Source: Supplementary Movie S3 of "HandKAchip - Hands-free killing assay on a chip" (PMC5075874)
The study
The authors built a microfluidic chip in which adult C. elegans are confined in chambers with a hexagonal array of micro-pillars, under a constant flow of bacterial suspension at 25 °C. The chip is imaged automatically to follow survival and other aspects of bacterial infection, worm by worm.

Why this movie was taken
It is the gene expression example. The worms are adult hermaphrodites carrying irg-1::GFP (agIs17), a transcriptional reporter of infection response gene 1; green fluorescence reports activity of the reporter. They are exposed to the pathogen Pseudomonas aeruginosa strain PA14. It is a single fluorescence panel, 13 frames. The label at top right gives the condition: "– PA14" is before exposure, "+ PA14" with a number of hours is time after exposure; the last frame is 30 h. The interval between frames is not stated, and there is no scale bar. Worms are free to move between frames and can enter or leave the field, so the same animal may not be identifiable from frame to frame.

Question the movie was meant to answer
What does irg-1::GFP fluorescence look like in the worms before and at different times after exposure to PA14, and how does it compare between worms?

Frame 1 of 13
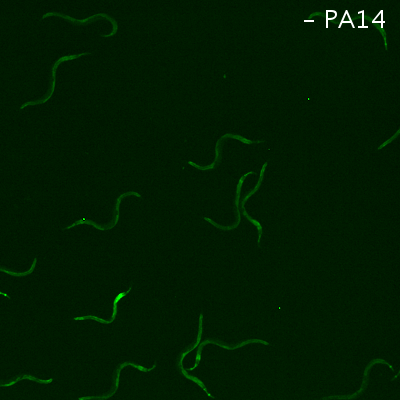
The intestine of *C. elegans*, a tube of just twenty large cells, absorbs food and also meets swallowed bacteria first, so it must tell a meal from an attack. From other work, PA14 switches on irg-1 in these cells through the transcription factor ZIP-2, mostly independently of other stress pathways. The trigger is thought to be blocked host translation: PA14 infection cleaves gut ribosomes, while the toxin ToxA can block translation but is not needed, since PA14 lacking it still induces irg-1::GFP normally (PMC7707567). The gut thus senses damage to its own protein synthesis. The irg-1::GFP reporter will show when each animal mounts this response. Because GFP must be made and is stable, it lags behind promoter activity and then accumulates.

Before exposure, the reporter is close to its resting state: most worms are only dimly fluorescent along the body, a level that probably mixes gut autofluorescence with weak basal expression. Many are somewhat brighter just ahead of the thin, tapering tail, where the posterior intestine lies. One animal is clearly brighter there than the others, so the baseline already varies between worms, perhaps through differences in stress, age or autofluorescence. The animals hold smooth sinusoidal bends, as crawling worms do, although a single frame cannot show movement.

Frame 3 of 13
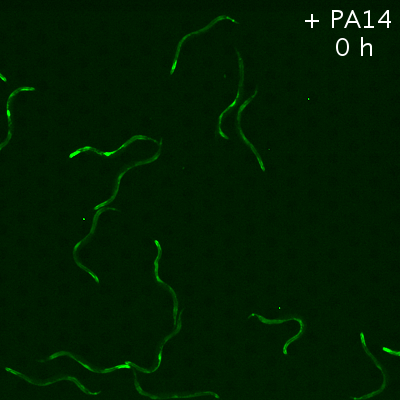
The worms arrive at PA14 exposure with signal already raised at the head end and in a short patch just ahead of mid-body, a rise that began before exposure and so is not mainly a response to the pathogen. Head ends are about twice as bright as at the start, and most of that gain had already appeared while the worms were unexposed. The posterior gut did not brighten with them; if anything it is slightly dimmer. One animal is distinctly brighter than its neighbours, so the baseline is uneven between worms as well as along each one.

A general age-related drift should have raised the whole gut, although irg-1 does rise over days of adulthood in other work (PMC7244029). A regional cause is more likely, perhaps mild stress from confinement and flow, or simply different worms in view. The mid-body patches could be particular intestinal cells expressing more GFP. The signal at the head tip lies ahead of the gut and may come from the pharynx, where this transgene also carries an mCherry marker (PMC7244029), or from surrounding tissue. The pillars now stand out as dark discs, so the medium probably glows faintly and the bacterial suspension has probably already arrived. The changed positions and bends show the worms are still moving. This frame, not the first, is the fairer baseline for induction.

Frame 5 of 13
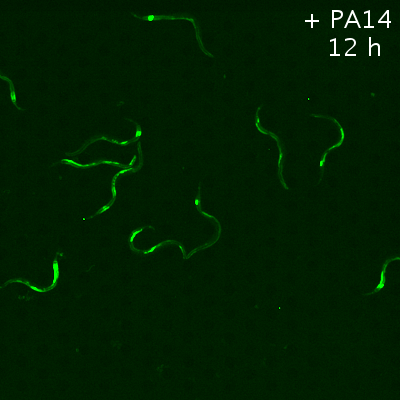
Between 0 and 12 h the reporter pattern turns over, from the front of the body to the gut just ahead of the tail, the first clear gut change that fits a response to PA14. At 6 h head ends were about 40% brighter than at 0 h and the front half, up to a patch just ahead of mid-body, was also brighter, while the posterior gut was unchanged. By 12 h the heads have lost about three quarters of that brightness and the posterior gut has more than doubled: many worms have a very bright, compact segment just ahead of the thin tail, probably the hindmost intestinal cells, and some have bright mid-body patches. The delay fits the time bacteria may need to build up, damage the cells and induce GFP.

The 6 h front-end rise could be an early response, since the foremost gut cells meet bacteria first, or continue the increase that began before exposure. Its loss within 6 h is fast for stable GFP, so different worms in view or a source other than GFP may contribute. It also argues against steady age-related drift.

Posterior gut cells may induce irg-1 most strongly, perhaps because their basal expression is higher or they meet more bacteria. Fluorescent material in the gut lumen could also contribute, and the head and tail assignment rests on shape alone. Response is uneven: some worms light a short spot, others a long stretch.

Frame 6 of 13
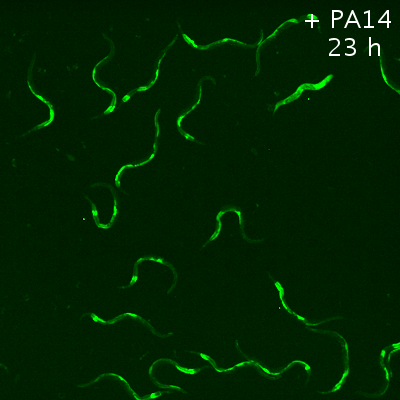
By 23 h irg-1::GFP activity is spread along much of the intestine in most worms, instead of being mainly a compact spot near the tail. Bright stretches now commonly run from just ahead of the tail into the mid-body, where signal is about 60% higher than at 12 h, while most heads stay dim. In several animals the posterior signal forms two lines flanking a darker core, as expected from paired gut cells around the lumen. This weakens my earlier suggestion of luminal material. The tail-end spot looks no brighter than at 12 h, but it reaches the display's ceiling in most worms at both times, so further induction there would be hidden. The visible change is more gut responding, probably as infection and translation block reach more cells. Brightness peaks in two places, just ahead of mid-body and ahead of the tail, so the patchiness may follow gut anatomy or particular cells as well as chance differences in timing.

One worm is about 30% shorter than the others, thick, and bright along nearly its whole body; it may be dying, since worms contract at death in other work (PMC5863043), but a single frame cannot show this. Death-associated autofluorescence is mainly blue (PMC3720247), so it probably adds little to the GFP. The others remain curved and slender. More worms are now in view, so this compares populations across an 11 h gap, not the same individuals.

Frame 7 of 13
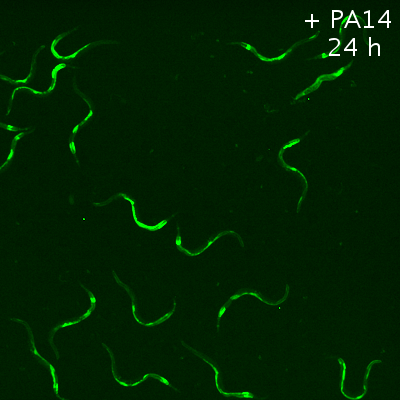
The gut response holds roughly steady over this hour: irg-1::GFP still marks the posterior intestine and patches of mid-body in most worms, while heads stay mostly dim. Since GFP is stable, one hour would add little to the existing pool. Differences along single guts persist: one animal has separate bright segments divided by dim stretches, whereas another is bright almost continuously from tail to mid-body. Neighbouring gut cells therefore probably differ in promoter activity or in how well they still translate GFP.

The slender worms have new positions and bends, so many are still moving. A short, thick worm, probably the one seen at 23 h, lies close by in nearly the same wavy posture, and has lost about 40% of its signal. That supports it being moribund or dead and nudged by flow; other worms filmed dying on this chip likewise hold one posture for hours as they turn pale (Movie S2). The fading could be GFP leaking or breaking down in failing cells, though a focus change could also dim it. A burst of death fluorescence is less likely, because that light is mainly blue (PMC3720247).

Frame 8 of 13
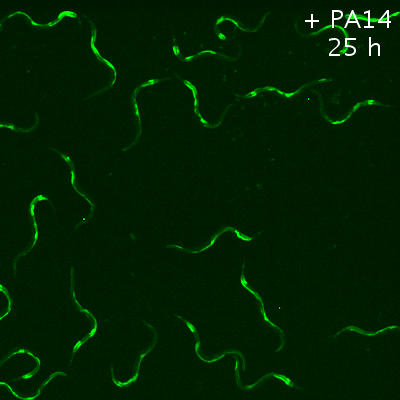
The gut response again holds steady, and it is running in animals that can still move: the slender worms have new positions and bends, so strong irg-1::GFP at this stage marks a defence under way, not the approach of death alone. Bright posterior segments, often paired lines around a darker core, still alternate with dim stretches toward mid-body.

In several worms roughly the front third is dim. The pharynx fills only part of that length, so the most anterior gut cells are probably responding weakly too, perhaps from lower promoter activity or less GFP translation. Worms still differ, some having long bright stretches and others only a thin, faint line.

The short, thick worm is no longer recognisable. Flow may have carried it out, or it may have relaxed and crawled away, so my suggestion that it was moribund or dead remains untested.

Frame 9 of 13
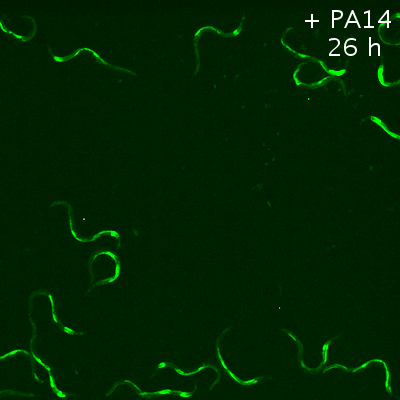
The population's gut response stays at about the same level, with irg-1::GFP still bright in the posterior intestine and patchy toward mid-body. Three worms near the upper right edge have very bright posterior guts. In one the brightest part is short, giving way to dimmer gut further forward; the other two are cut off by the edge, so how far their signal extends cannot be judged. In one of these, paired lines flank a darker core, so the signal is probably in the gut cells rather than the lumen. These may simply be strong responders that crawled into view: one hour adds little stable GFP, and I cannot match individuals.

The worms have left the middle of the field and hold new, deep bends, so most are probably still crawling at 26 h.

Dim heads are not universal, which qualifies my earlier description: one worm at lower right has a bright streak near its head end, separated from the bright posterior gut by dimmer body, and a similar pattern was visible in a worm an hour ago. The streak could be the foremost gut cells or the pharynx. If it is gut, the two ends of the intestine can respond while the cells between lag.

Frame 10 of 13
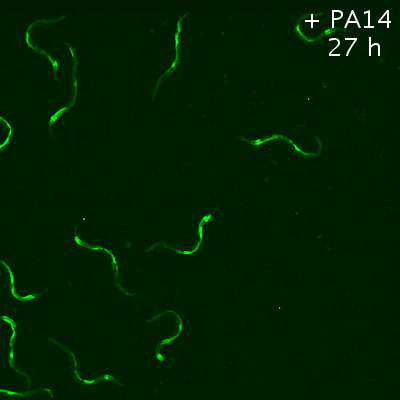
The gut response persists at 27 h without a clear further rise: irg-1::GFP peaks in the posterior intestine in most worms, with a second bright place just ahead of mid-body, and is low in most heads. The very bright posterior guts seen an hour ago near the right edge are missing, but those worms have probably crawled out of view. GFP's stability also argues against the reporter shutting down within an hour. The remaining worms hold fresh, smooth bends in new places, so most can still crawl.

One worm right of centre shows paired lines near the tail, then a dimmer stretch, then a bright mid-body patch. I attributed such gaps to differences between gut cells, but a patch at much the same position in several worms suggests anatomy too: the adult gonad and eggs press on and displace the intestine. Another worm, at upper left, has a bright streak near its head, separated from its bright posterior gut by dimmer body. This pattern therefore recurs, perhaps in the same animal, though whether the streak is gut or pharynx remains unclear.

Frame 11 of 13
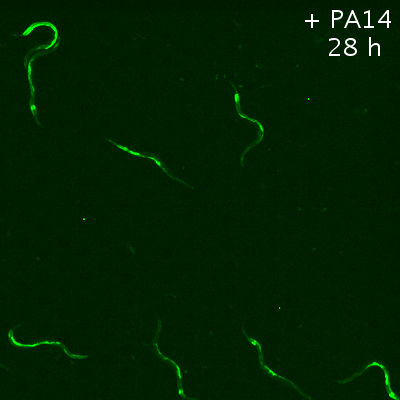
The gut response persists at 28 h with no clear population-wide rise, and irg-1::GFP remains strongest in the posterior intestine. At upper left, one worm has a long, almost continuous bright posterior stretch. Seeing such a strong responder again fits my view that those at 26 h crawled away rather than shutting the reporter down, though it need not be one of them.

Its neighbour, lying against it with the dim front ends side by side, instead has a compact paired spot near the tail and a separate mid-body stretch. Sharing a place now does not mean sharing a history, but local conditions alone are unlikely to explain such different patterns. Gut colonisation, damage or ability to translate GFP probably differ between the animals.

In the nearly straight worm near the centre, the bright gut narrows and runs along one side of a dim mid-body bulge, probably gonad or eggs. This supports anatomy contributing to the patchiness.

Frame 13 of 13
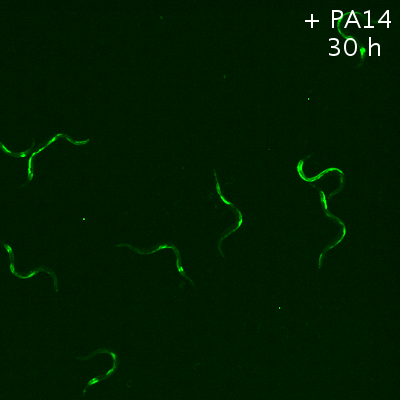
The gut response stays at its plateau to 30 h: irg-1::GFP is still strongest in the posterior intestine of most worms and patchy toward mid-body, and average body signal has barely changed since 23 h. Either induction has levelled off, or the gut cells keep the promoter active while PA14's block on translation limits new GFP; a reporter made by translation cannot separate these. The brightest posterior segments are at the display's ceiling, so a rise confined to them would not show.

The worms still differ. Right of centre, one has a long, almost continuous bright stretch with paired lines, while the worm touching it has a shorter bright posterior segment and a thinner, uneven line further forward. At upper left, signal extends almost to the blunt head tip, so some of it probably lies in the pharynx or nearby tissue, ahead of the gut. Most other heads remain dim.

All the visible worms hold smooth bends, and their rearrangement each hour suggests they still crawl. In this study's wild-type survival movie most worms still look dark and change posture at about 34–40 h and become pale husks by about 60 h, so this defence probably precedes most deaths. Without an unexposed group of the same age, the movie cannot fully exclude ageing, which raises irg-1 over days in other work (PMC7244029).

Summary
The *C. elegans* intestine absorbs food and also monitors swallowed bacteria. In other work, PA14 induces irg-1 there largely through ZIP-2, apparently because infection blocks host translation; ToxA can do this but is not required (PMC7707567). irg-1::GFP reports that induction with a delay, and stable GFP keeps a record of past activity.

Before exposure, most worms were dim, with slightly more signal in the posterior gut and one clearly brighter animal. By 0 h head ends were about twice as bright, a rise that had mostly appeared before PA14 arrived, while the posterior gut had not risen. At 6 h the heads and front half were brighter still. By 12 h the heads had lost about three quarters of that signal and the posterior gut had more than doubled, often as a very bright spot ahead of the tail. By 23 h long, patchy stretches of gut were bright in most worms. From 23 to 30 h average body signal stayed flat, perhaps because induction levelled off or blocked translation limited new GFP, although the brightest segments were at the display's ceiling. Changing positions and bends suggest that most worms kept moving.

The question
The movie answers this partly. Worms are mostly dim before exposure (frame 1), and the head-end rise by 0 h (frame 3) makes that frame the fairer baseline. The 6 h worms are brighter in the front half only (frame 4). A strong posterior gut signal is evident by 12 h (frame 5), and more of the gut is bright from 23 to 30 h (frames 6–13). Worms differ throughout: at 12 h some have one compact spot and others long stretches, and at 30 h two touching worms differ in the length of their bright gut. Onset in the posterior gut falls between 6 and 12 h only as a population result from a few worms per frame, because individuals cannot be followed. In other work irg-1::GFP is visible after 12 h on PA14 but not on a less virulent *gacA* mutant (PMC7707567), which fits this timing. Without age-matched unexposed worms here, PA14 is the likely cause but is not proven.

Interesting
1. The hindmost gut shows the first large, lasting rise, by 12 h. Its cells may meet more bacteria or have a more responsive promoter. I am fairly confident of the pattern, but not of the cause. Imaging tagged PA14 with irg-1::GFP in single worms, alongside worms whose translation is blocked by a drug without infection, could separate these.

2. Bright gut segments alternate with dim ones, even at 30 h, and in many worms one patch lies just ahead of mid-body. A recurring position points to anatomy, such as gonad and eggs displacing the gut, or to particular gut cells, more than to random differences. I am moderately confident of the position. High-resolution imaging with a constitutive gut marker, plus single-molecule FISH for irg-1 mRNA, would test this.

3. Head ends brightened from before exposure until 6 h, then mostly dimmed by 12 h, faster than stable GFP would be expected to fade. This could be stress acting on the pharynx or nearby tissue, an early front-gut response, or different worms in view. Leak from the strain's pharyngeal mCherry marker should be steady, so it would not by itself explain the rise and fall. I have low confidence in any cause. Tracking unexposed worms on *E. coli* in the chip, alongside non-transgenic worms to measure autofluorescence, would help.

